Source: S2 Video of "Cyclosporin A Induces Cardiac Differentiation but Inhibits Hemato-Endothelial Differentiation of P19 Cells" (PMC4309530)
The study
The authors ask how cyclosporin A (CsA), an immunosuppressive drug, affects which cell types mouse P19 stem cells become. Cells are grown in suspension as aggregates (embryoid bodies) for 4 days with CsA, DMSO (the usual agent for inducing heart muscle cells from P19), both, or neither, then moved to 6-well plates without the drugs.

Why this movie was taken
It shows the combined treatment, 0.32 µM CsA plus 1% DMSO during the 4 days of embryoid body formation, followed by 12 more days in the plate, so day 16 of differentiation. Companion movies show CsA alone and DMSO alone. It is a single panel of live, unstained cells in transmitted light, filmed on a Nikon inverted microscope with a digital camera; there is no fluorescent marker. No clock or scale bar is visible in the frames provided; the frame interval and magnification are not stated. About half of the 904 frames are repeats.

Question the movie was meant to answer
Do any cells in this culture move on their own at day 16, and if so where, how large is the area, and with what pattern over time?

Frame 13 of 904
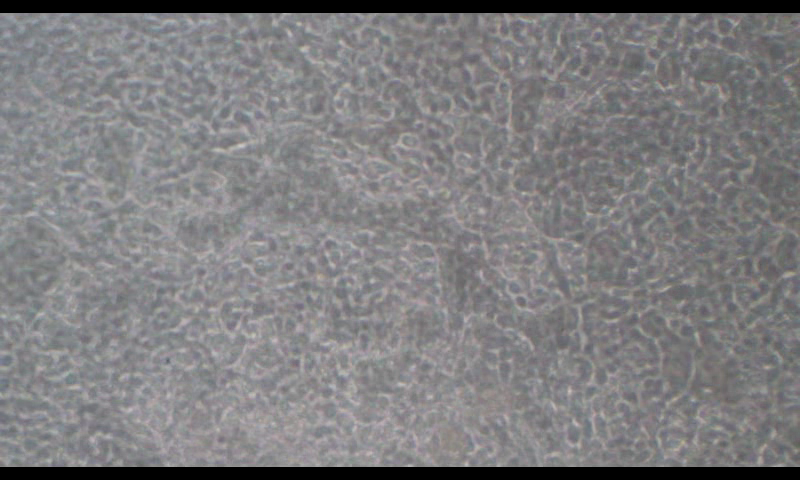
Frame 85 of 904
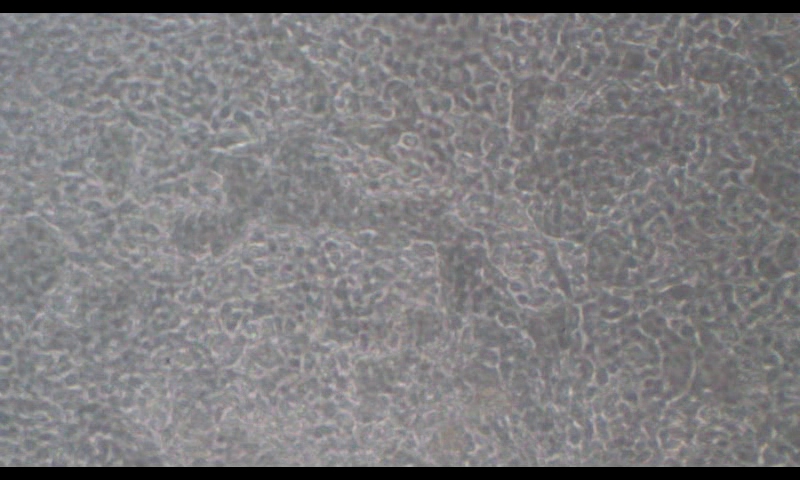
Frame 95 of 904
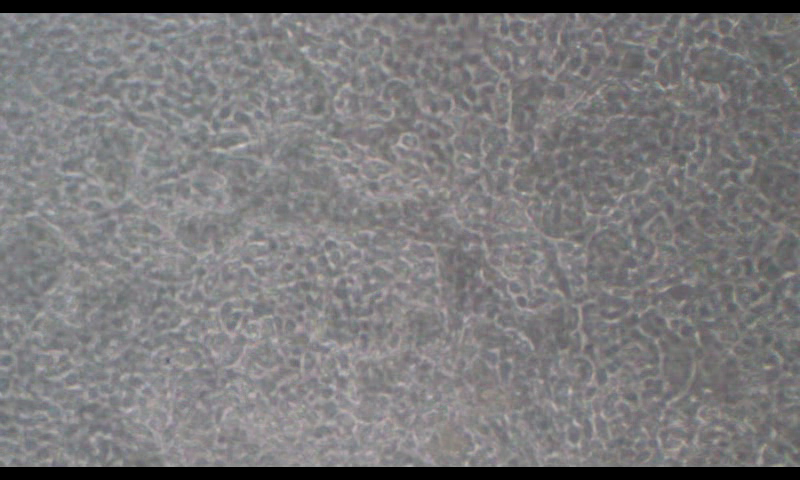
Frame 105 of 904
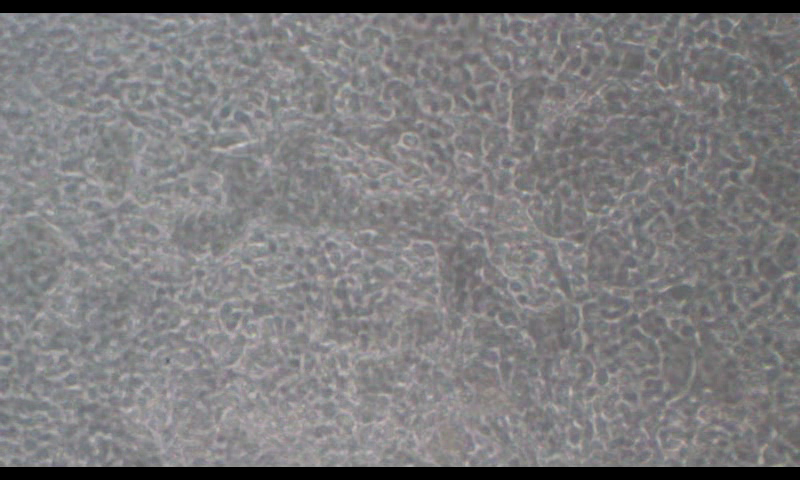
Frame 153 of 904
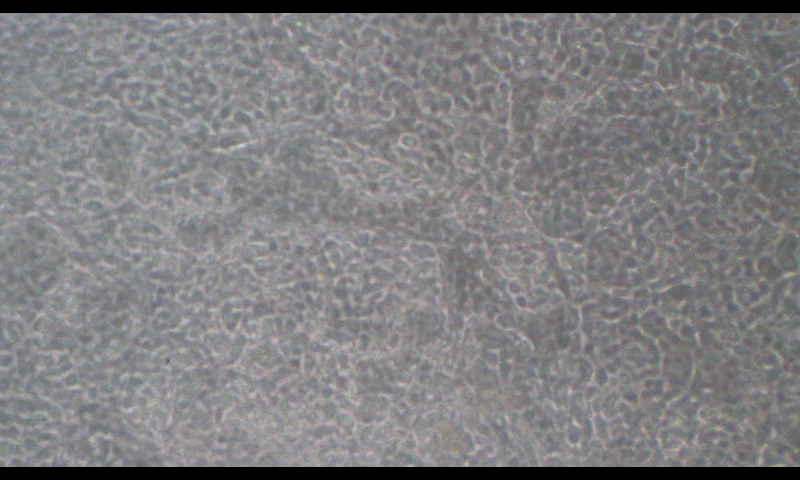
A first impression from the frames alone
The far area's delay after a strand beat depends on how recently it last beat, as in tissue still recovering. I sorted 32 strand beats in the notes by the time since the far area's previous beat. The mean wait to its next beat was about 14 frames when it had beaten 0-4 frames earlier (5 beats), 6.4 at 6-8 frames (5), 4.7 at 10-12 (9), 3.8 at 14-18 (10) and 4.0 at 20 or more (3). A far area on its own clock of about 20 frames would wait roughly 13 frames in the 6-8 group and 8-9 in the 10-12 group; the observed waits are half that or less. In heart tissue, conduction slows when a tissue is excited before it has fully recovered. Inference: the strand really excites the far area, and the delay reflects partial recovery. Far-area intervals in the 6-8 group are almost constant (14, 14, 14, 12, 14), as a recovery limit would give. This goes beyond the notes' open choice between conduction and an independent pacemaker. The sorting was done after the fact on peaks read to about 2 frames.

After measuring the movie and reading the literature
Strand beats trigger a neighbour after recovery-dependent delay
In one dish of P19-derived heart cells, a beating patch followed all 27 neighbouring-strand beats that came at least five frames after its own last beat, and it followed later when it had had less time to recover.

Two tests that the full claim needs could not be run: pacing the strand with early stimuli, and recording voltage or calcium. A third, separating graded slowing from a hard refractory floor, was run and came out undecided. Everything below concerns one strand-patch pair in one movie.

The culture holds several beating territories, among them a left block, a long strand and an upper-right patch, the 'far area'. The strand beat 33 times and the patch 46 times, with a clean gap between beats and non-beats. Sorting 32 strand beats by time since the patch last beat reproduces the first reader's groups, with mean waits of 14.7, 6.6, 4.9, 3.6 and 3.6 frames.

The strand does influence the patch. The patch followed within about seven frames after 27 of 32 strand beats: 27 of 27 when it had rested five frames or more, and none of 5 when it had just beaten. Shifted or shuffled strand trains give 32%, never as much as seen. All 13 patch intervals without a strand beat last 18 frames or more; with one they go down to 12. Left-block beats without a strand beat captured the patch in 2 of 13 cases. On average maps the strand contracts first and the patch 4-6 frames later. The reverse is not seen: the strand followed 5 of 17 patch beats, no more than chance.

Does the delay reflect recovery? In the broad sense, yes. A free clock fails, and fixed latency with simple block predicts too weak a trend and too long an interval after early strand beats. The trend survives allowance for drift and appears in both halves. But shuffled trains also yield falling waits, so the slope is not proof, and at 4-10 frames the patch interval is nearly constant, as a floor would give. A smooth curve fits better by AICc, yet both fitted models simulate the data acceptably, and my first restitution simulation did not.

Mechanism is inference. Conduction restitution, phase resetting and mechanical pull all predict this. Four of five strand beats landing almost with a patch beat precede shortened intervals, unlike simple block; five are too few to press.

The other movies cannot test it: DMSO tissue beats nearly together, and the CsA spots show no fixed lag. The source paper reports cluster size and beating incidence only. Neighbour-driven phase-response curves are known from human heart spheroids. This is a well-supported new instance of ordinary cardiac behaviour.

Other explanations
1. Independent clock in R: rejected; predicts wait 9.7 (7.3-12.4) at 9 or more versus 4.1, and 37 R beats (34-40) versus 46. Under 0.03.
2. Constant latency plus simple block when early: disfavoured; rho at 5 or more -0.29 versus -0.71 (p 0.004), early R interval 23.5 versus 16.1 (p 0.01); its slope and the 9-or-more trend are not excluded. 0.05.
3. Floor (about 15 in the fit) plus fixed latency (about 4): compatible with all statistics. 0.4. It is still recovery dependence, of a cruder kind.
4. Phase resetting of an R pacemaker by strand current: not separable from restitution by motion. Four of the five intervals with a strand beat at 0-4 frames (13.8-16.1; the fifth 19.9) are shorter than all 13 strand-free intervals. Label permutation: 0 of 5,000; the more cautious shift and shuffle nulls give p 0.02-0.04. 0.35, overlapping.
5. Mechanical triggering: R core is visibly tugged at strand beats. Untested, 0.1.
6. Hidden common driver: the visible candidate B gives 48% versus 32% (p 0.049) but 2 of 13 without S. Unseen driver 0.07.
7. Artefact (tug counted as a beat, drift, repeated frames): under 0.03.

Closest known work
Nearest: PMC12900431 (opened). Human iPSC cardiac spheroids excited by a coupled light-driven spheroid; phase-response curve with a discontinuity, a 'hook' just after it and a linear segment. Same: input from a coupled neighbour triggers a spontaneous patch, and the outcome depends on time since its last beat. Differs: human, paced, voltage dye; early stimuli there do little or prolong the cycle. What is left as new: an unpaced P19 example seen by motion alone, and the possible early shortening (4 of 5 intervals).
PMC3123623 (opened in passages): cardiomyocyte networks joined through fibroblasts, delays up to 11 ms, sometimes losing synchrony. Weakly coupled islands, no recovery curve in what I read.
PMC4585316 (opened in passages): slow, uneven conduction in mouse ES-derived strands, no block; refractory period by ramp pacing.
PMC8178324 (opened in passages): synchronisation of joined clusters.
PMC10154624 (abstract opening only): step delays at AV-node and Purkinje junctions.
Recovery-dependent delay and phase resetting are established cardiac knowledge.

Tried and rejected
Independent clock; constant latency with simple block; left block as driver; drift over the movie and previous strand interval (rho -0.22, p 0.28) as cause of the trend; slope alone as proof. One-way passage, claimed in my first version, is softened: of 17 R beats with no strand beat in the prior 9 frames, 5 were followed by the strand in 1-7.2 frames, 29% versus 34% (17-48%) by chance, so there is no evidence of return triggering but an occasional return is not excluded. Graded slowing over floor: not separated. Optical flow was computed but not used for timing. No conversion to milliseconds or micrometres: frame interval and scale are unknown.

